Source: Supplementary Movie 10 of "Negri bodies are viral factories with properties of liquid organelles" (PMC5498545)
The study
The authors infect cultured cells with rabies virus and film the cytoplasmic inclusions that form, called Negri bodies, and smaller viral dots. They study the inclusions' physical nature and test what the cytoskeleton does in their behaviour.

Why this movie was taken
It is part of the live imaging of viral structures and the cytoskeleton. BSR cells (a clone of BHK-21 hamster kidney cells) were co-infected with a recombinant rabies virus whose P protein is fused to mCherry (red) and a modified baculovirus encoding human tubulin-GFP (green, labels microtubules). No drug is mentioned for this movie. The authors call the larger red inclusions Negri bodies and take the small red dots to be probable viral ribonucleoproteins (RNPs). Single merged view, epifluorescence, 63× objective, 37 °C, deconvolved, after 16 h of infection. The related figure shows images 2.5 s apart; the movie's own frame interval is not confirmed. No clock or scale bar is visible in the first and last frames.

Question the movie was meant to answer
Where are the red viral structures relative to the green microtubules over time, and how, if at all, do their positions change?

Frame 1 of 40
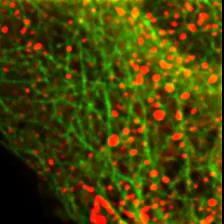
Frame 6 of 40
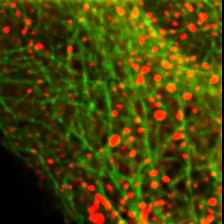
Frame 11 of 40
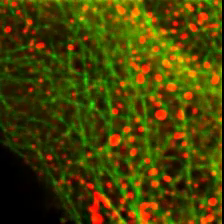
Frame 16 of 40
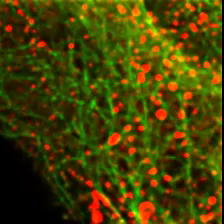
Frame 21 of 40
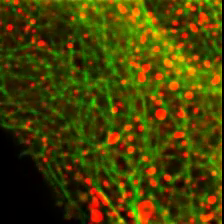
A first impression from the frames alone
One P-rich mass, two fates: the arm off the filament breaks into rounded bodies while the arm on the filament stays a rod. Seen: the inverted-V mass separates near its apex at about frames 15-21. The marginal arm becomes a row of rounder bodies. The deeper arm stays a rod several times longer than wide to frame 40, with tubulin signal along one side and a curled tip from about frame 24. Established: a free liquid cylinder tends to break into drops or round up, whereas wetting a fibre can slow this. Inference: microtubule contact may stabilise an elongated Negri body by wetting, or a membrane or gel-like state may hold its shape. Both arms come from one mass, so they serve partly as an internal comparison.

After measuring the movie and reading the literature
Rod-shaped rabies inclusion persists beside a microtubule
In one rabies inclusion that split, one piece stayed rod-shaped beside a microtubule for the remaining 50 or so seconds of film, but that same arm had already shed a droplet, so nothing here shows that the microtubule holds the shape.

What could not be tested comes first. No membrane label, depth information, FRAP of the rod or acute microtubule loss is available, so why the rod keeps its shape is unknown. The case is one mass in one cell.

The first reader saw an angular, P-rich Negri body split so that the arm off a microtubule broke up while the arm on it stayed a rod. The rod is real. The contrast is not.

From the apex notch at frames 19-20 to frame 40, the deep piece keeps an axial ratio of 3.4-3.7 with steady area. A tubulin ridge follows one side, about 2.3 pixels from its centre line, with none comparable at the marginal arm. Matching Fig. 5d to frames 28-40 gives 2.5 s per frame, so the separate rod is followed for about 52 s.

But the filament arm breaks first, dropping a bead at frame 6; the bridge intensity falls from 235 to about 100. The other arm only notches, its middle piece is still elongated, and its lower piece is cut by the image edge. The arms therefore give no clean comparison.

Could wetting of the microtubule still resist rounding? Against it, one lobed body in the nocodazole movie keeps its ratio (2.14-2.23) for 60 s, and across 51 tracked inclusions elongation does not correlate with rim tubulin. For it, the 12 elongated inclusions have somewhat brighter tubulin rims (p 0.04, uncorrected), and rods in Movies 8 and 3 shorten or curl with time, so persistence elsewhere is not unlimited. The nocodazole cell is older and its microtubules are not imaged. A nearby C-shaped body closes and fills in about 30 s, suggesting fluid material, yet stays at ratio 1.4-1.6. My inference, at about even odds, is a slowly relaxing or barrier-held body; the authors report non-round, membrane-associated bodies at 24 h and deformation at barriers.

Fig. 5d's overview includes this mass, but the passages read do not discuss it. Supplementary Fig. 5, on deconvolution, was not opened. The closest result is elongated stress granules that conform to microtubules; what is left as new is one viral example without perturbation.

Decisive next step: volume imaging of P, tubulin and ER membrane with acute microtubule loss during filming. If the rod rounds within tens of seconds, contact was holding it; if not, look to membrane or material stiffness.

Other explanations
A. Side-on wetting or adhesion to the microtubule holds the rod (30%). For: side contact in every frame sampled; brighter rims of 12 elongated inclusions; stress granules conform to microtubules in print. Against: the same arm lost a bead while beside the filament; a lobed body keeps its shape under nocodazole; no correlation over 51 tracks. Contact is projected only.
B. Pulling by motors or moving microtubules draws out the arm and bead (10%). For: the arm extends at frames 4-5 before the bead detaches, and small dots travel on microtubules. Against: the bead then stays within a few pixels.
C. The rod is a chain of close bodies, or solid or gel-like (about 7%). For: saturation hides internal gaps. Against: uniform width. A nearby C-shaped body closes into a ring and fills over frames 8-20, about 30 s (solidity 0.65-0.76 to 0.89), which suggests fluid material; but it is clipped by the frame, its solidity later varies 0.79-0.89, and it stops at ratio 1.4-1.6, so it does not fully round.
D. Imaging artefact (about 3% for the rod; likelier for the apex break, which is only a notch).

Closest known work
Nearest, opened in passages: PMC9106579. Stress granules in human cells: 21% have ratio above 1.5, up to 5.2; elongated ones fit gaps in the microtubule network, attributed to adhesion; high ratios can relax with time; neutrally wetting droplets prefer the side of filaments. Same: elongated liquid body beside microtubules. Left as new: only that the body is a viral factory, followed live through a split (n = 1).
PMC5498545 (source, opened in passages): shape loss with membranes, barrier deformation; no microtubule-held rod in the passages read.
PMC9767369 (opened in passages): late Negri bodies gain a double membrane and lose roundness; N0-P droplets lose spherical shape with RNA; no microtubule shaping in the passages returned.
Not opened, search text only: PMC10191439 (non-spherical stress granules needing an elastic term); PMC13308056 (capillary bundling of microtubules); PMC4490368 (breakup of a liquid layer on a fibre); PMC11621325 (reovirus condensates containing microtubules and membranes).

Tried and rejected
A fixed threshold could not split the mass, so bottleneck thresholds and watershed were used. The first width estimate merged the neighbouring body and was replaced. Rim tubulin and axis alignment over 51 tracks gave one weak positive (rims brighter, p 0.04) and two nulls; no positive control was run for alignment. The Movie 8 measurement uses a frame-relative threshold and the Movie 9 one a saturated display, so both are coarse. The earlier statement that the Movie 8 rod lasts 100 s was too long and is narrowed to about 80 s.

